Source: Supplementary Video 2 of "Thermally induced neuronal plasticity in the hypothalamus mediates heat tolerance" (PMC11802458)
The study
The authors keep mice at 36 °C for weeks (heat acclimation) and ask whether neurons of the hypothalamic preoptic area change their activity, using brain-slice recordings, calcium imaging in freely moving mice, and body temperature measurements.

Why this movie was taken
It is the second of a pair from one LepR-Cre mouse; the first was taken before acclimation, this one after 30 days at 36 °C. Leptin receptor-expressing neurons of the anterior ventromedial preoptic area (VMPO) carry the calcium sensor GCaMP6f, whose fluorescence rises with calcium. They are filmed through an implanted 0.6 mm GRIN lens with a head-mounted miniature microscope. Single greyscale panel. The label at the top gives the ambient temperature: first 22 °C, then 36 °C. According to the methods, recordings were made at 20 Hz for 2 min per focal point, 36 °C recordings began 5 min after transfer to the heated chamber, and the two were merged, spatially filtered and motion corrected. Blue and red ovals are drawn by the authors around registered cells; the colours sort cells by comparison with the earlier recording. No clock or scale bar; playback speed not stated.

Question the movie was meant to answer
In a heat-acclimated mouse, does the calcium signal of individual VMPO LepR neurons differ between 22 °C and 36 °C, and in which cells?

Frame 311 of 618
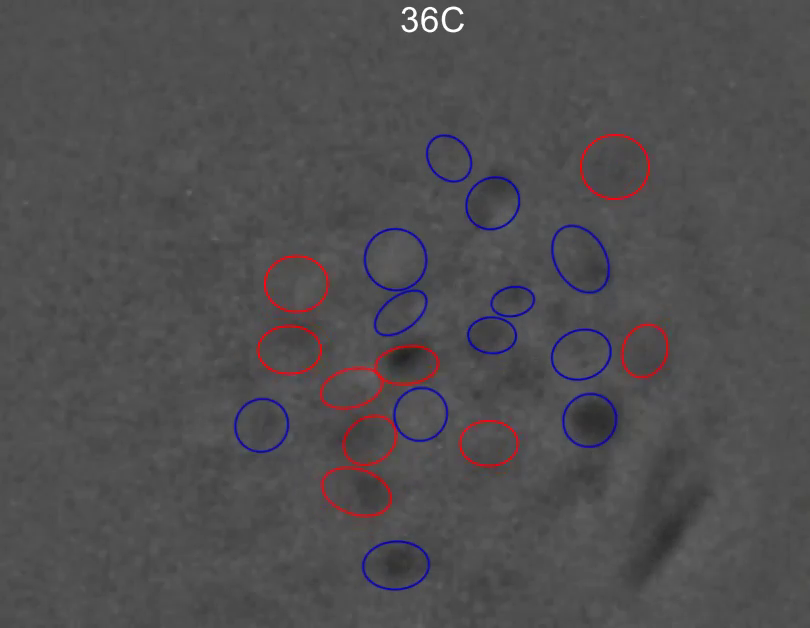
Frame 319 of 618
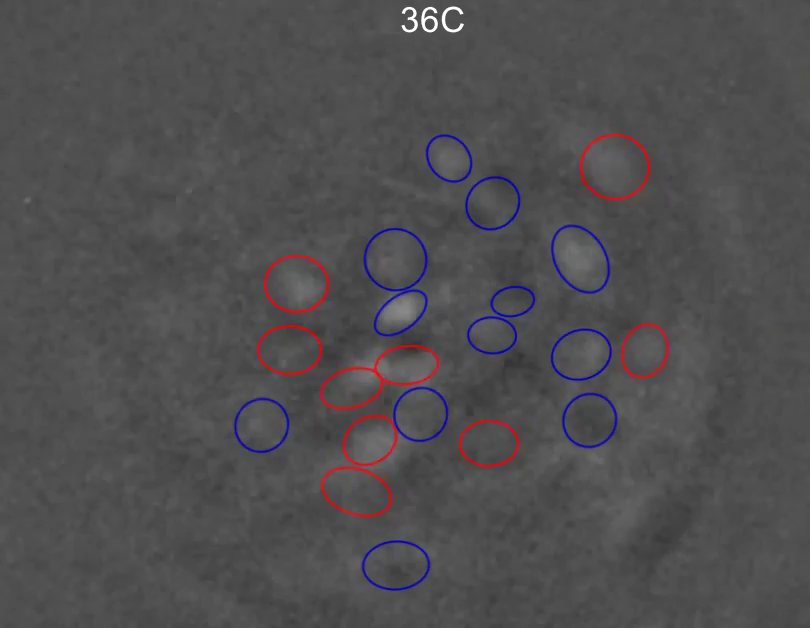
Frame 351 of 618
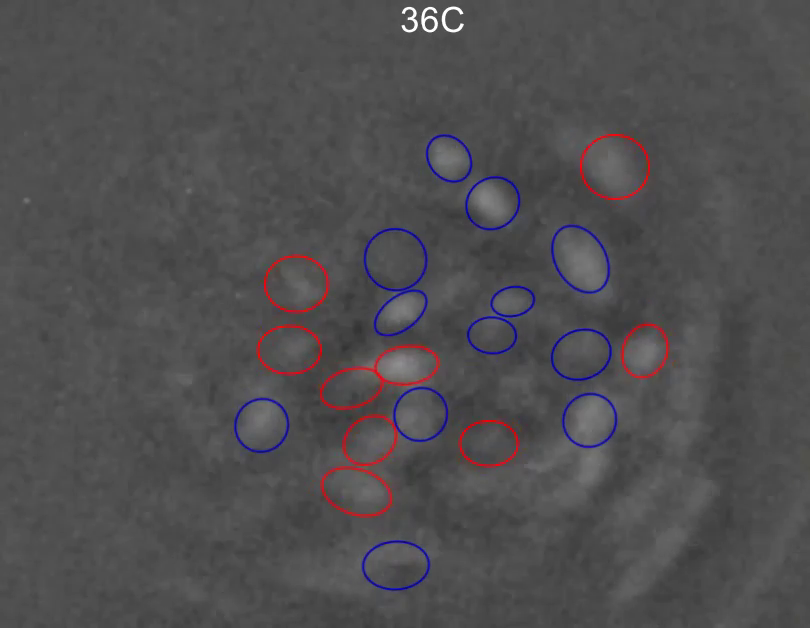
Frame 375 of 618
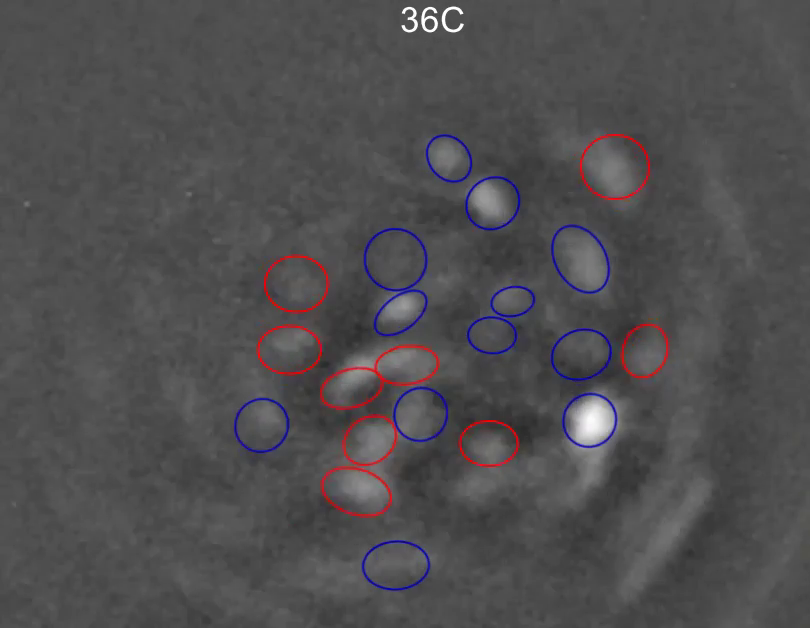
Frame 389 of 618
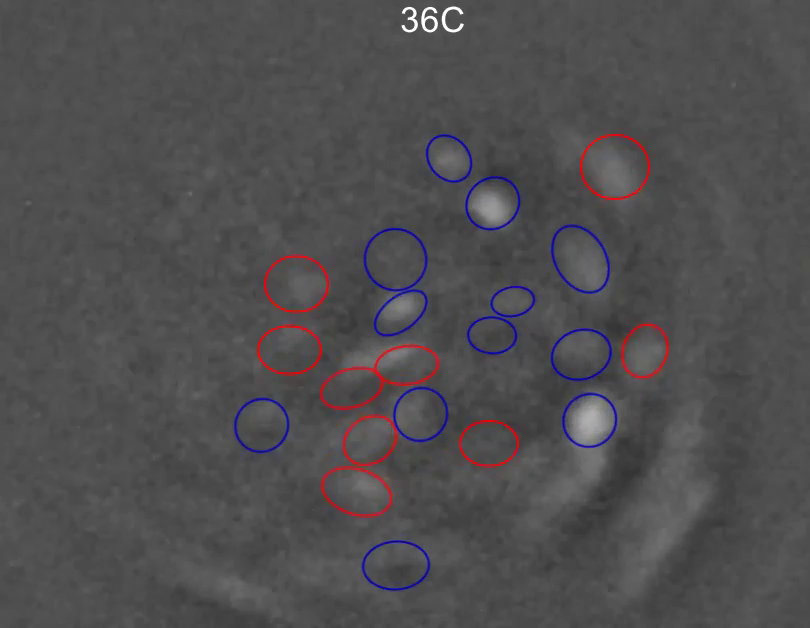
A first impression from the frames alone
One VMPO LepR neuron alternates between active and quiet phases under constant heat. Seen: the soma is still dim at 311-319, brightest in the field at 370-375, lower at 405, bright again at 423, near background at 476-481, bright at 521-529 and rising again by 617, with the label fixed at 36C. It shows no such episodes in the 22C segment. Intervals between peaks are irregular, tens of seconds if each half spans 2 min. Known: GCaMP6f decays faster than these phases, so they probably reflect changes in firing. Inference: a fixed ambient temperature does not set this cell's rate by itself. Intermittent input, behaviour, or intrinsic bursting uncovered by acclimation could gate it. Earlier notes say the same cell barely responded before acclimation, so it may have gained this mode.

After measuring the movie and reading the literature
A heat-activated brain cell waxes and wanes
In a heat-adapted mouse held at 36 °C, one temperature-control brain cell repeatedly brightened and dimmed over about two minutes without falling back to its 22 °C level, but animal movement rose and fell with it and the cause was not tested.

What this movie cannot settle comes first: it has no behaviour, brain temperature or reference fluorophore, so the cause of the brightness waves is untested.

The waves are there. In one of 21 outlined cells, brightness is flat at 22 °C (s.d. 1.0), then at 36 °C peaks four times, at +130, +143, +106 and +78 above its 22 °C level, with troughs between +30 and +84. Its excursion grows 30.6-fold, the largest in the field; 13 of 21 cells grow more than threefold.

'Quiet' is misleading. All 21 cells have mirror-image means at the two temperatures, so mid-grey is the average of the merged movie, not rest. The cell that seems to vanish at 481 is still about 30 levels above 22 °C. Even that floor depends on joining two recordings, and 14 of 21 cells step up at the join.

Motion is the most serious rival. Frame-to-frame change away from all cells follows this cell at 0.75-0.78, and three jumps in its trace fall on motion frames. Against a pure artefact, the bright soma stays put (centroid s.d. 1.4 and 1.0 px), keeps its width, and shows the same episodes in low-motion frames alone, although those are few. A moving or aroused animal with a responding neuron would look like this, as would some residual artefact or video noise.

The waves are partly shared. Correlation with the mean of the other 20 cells is 0.64, and 0.50-0.60 after removing the motion measure. The sharing is uneven: 7 of 20 cells exceed 0.5 and 5 of 20 are at or below 0.2. Six of 60 non-cell patches also exceed 0.5. Sixteen of 20 others rise at the first peak, 9 at the second and third, 1 at the fourth. At 22 °C, 9 of 20 correlate negatively with this cell. I therefore hold a biological shared signal at only 40%. The seemingly private episode at 407-427 also shrinks once motion is removed.

Before acclimation this cell barely varied, yet its neighbours already co-fluctuated at 36 °C (median pairwise correlation 0.45, against 0.31 after). Acclimation may have raised this cell's amplitude; it did not create shared episodes.

The paper already plots such fluctuation in Fig. 1g and Extended Data Fig. 3f, without an analysis of timing that I could find. Slice firing after acclimation is highly regular, so the contrast is fair but expected in an awake animal. Slow bursting in a neighbouring nucleus is only a lead.

Verdict: real fluctuation, over-read as on/off, cause open, already visible in the source.

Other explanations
1. Motion or focus artefact. For: motion proxy 0.75-0.78; trace jumps at motion frames 411, 427, 437; dim-frame centroid shifts up to 4-6 px. Against: stable bright-frame centroid, constant width, episodes kept in low-motion frames. About 15% as main cause.
2. Neuropil or scatter. Against: ring R² 0.05, sharp profile. For: the high-pass filter makes halos, so the ring is imperfect, and non-cell patches correlate either way. About 5%.
3. Intrinsic slow bursting uncovered by acclimation. For: this cell's excess at 407-427. Against: that excess shrinks from +49 to +9 to +17 once the motion proxy is removed; slice firing after acclimation is regular (ED Fig. 2i,j). Untested; about 10%.
4. True on/off alternation. Against: floor +30. Not excluded if the splice step is optical. About 5%.

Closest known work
Nearest: PMC11802458 (source, opened in passages and figures): same preparation, fluctuating 36 °C responses already plotted. Left as new: only the timing, floor and partial sharing measured here, in one cell's recording.
PMC13355658 (opened in passages): intrinsic bursting in ~12% of VLPO neurons in juvenile slices, group mean periods 1.9-18.9 s, persisting in TTX. Similar time scale; different nucleus, no heat, not in vivo.
PMC11729562 (opened in passages): mPOA TRPV1 GCaMP6s population signal stays raised after heat-acclimation training; no single cells.
PMC11909230 (opened; calcium keywords: no match). PMC12393463 (opened in passages; no in vivo single-cell imaging found).
PMC8551479, PMC10179316 (abstracts only): preoptic calcium varies with sleep-wake state.

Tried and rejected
Duplicates, background drift, widespread saturation: not found. Linear trend: correlations essentially unchanged. 'Quiet equals background': rejected, 21 of 21 mirror-symmetric means. 'Only this cell does it': rejected, 13 of 21 exceed three times their 22 °C excursion. 'A robust shared wave': weakened. Without ring subtraction 6 of 20 exceed 0.5 and 11 of 20 are at or below 0.2; non-cell patches reach 0.5 in 6 of 60; in the 75 of 139 low-motion frames the population correlation is 0.54 with 5 of 20 above 0.5; at 22 °C 9 of 20 correlate below -0.2 and 2 above 0.2. 'Private 407-427 burst': weakened by motion removal. Regressing out a whole-field frame difference that includes the cells leaves cell-population correlation 0.39.

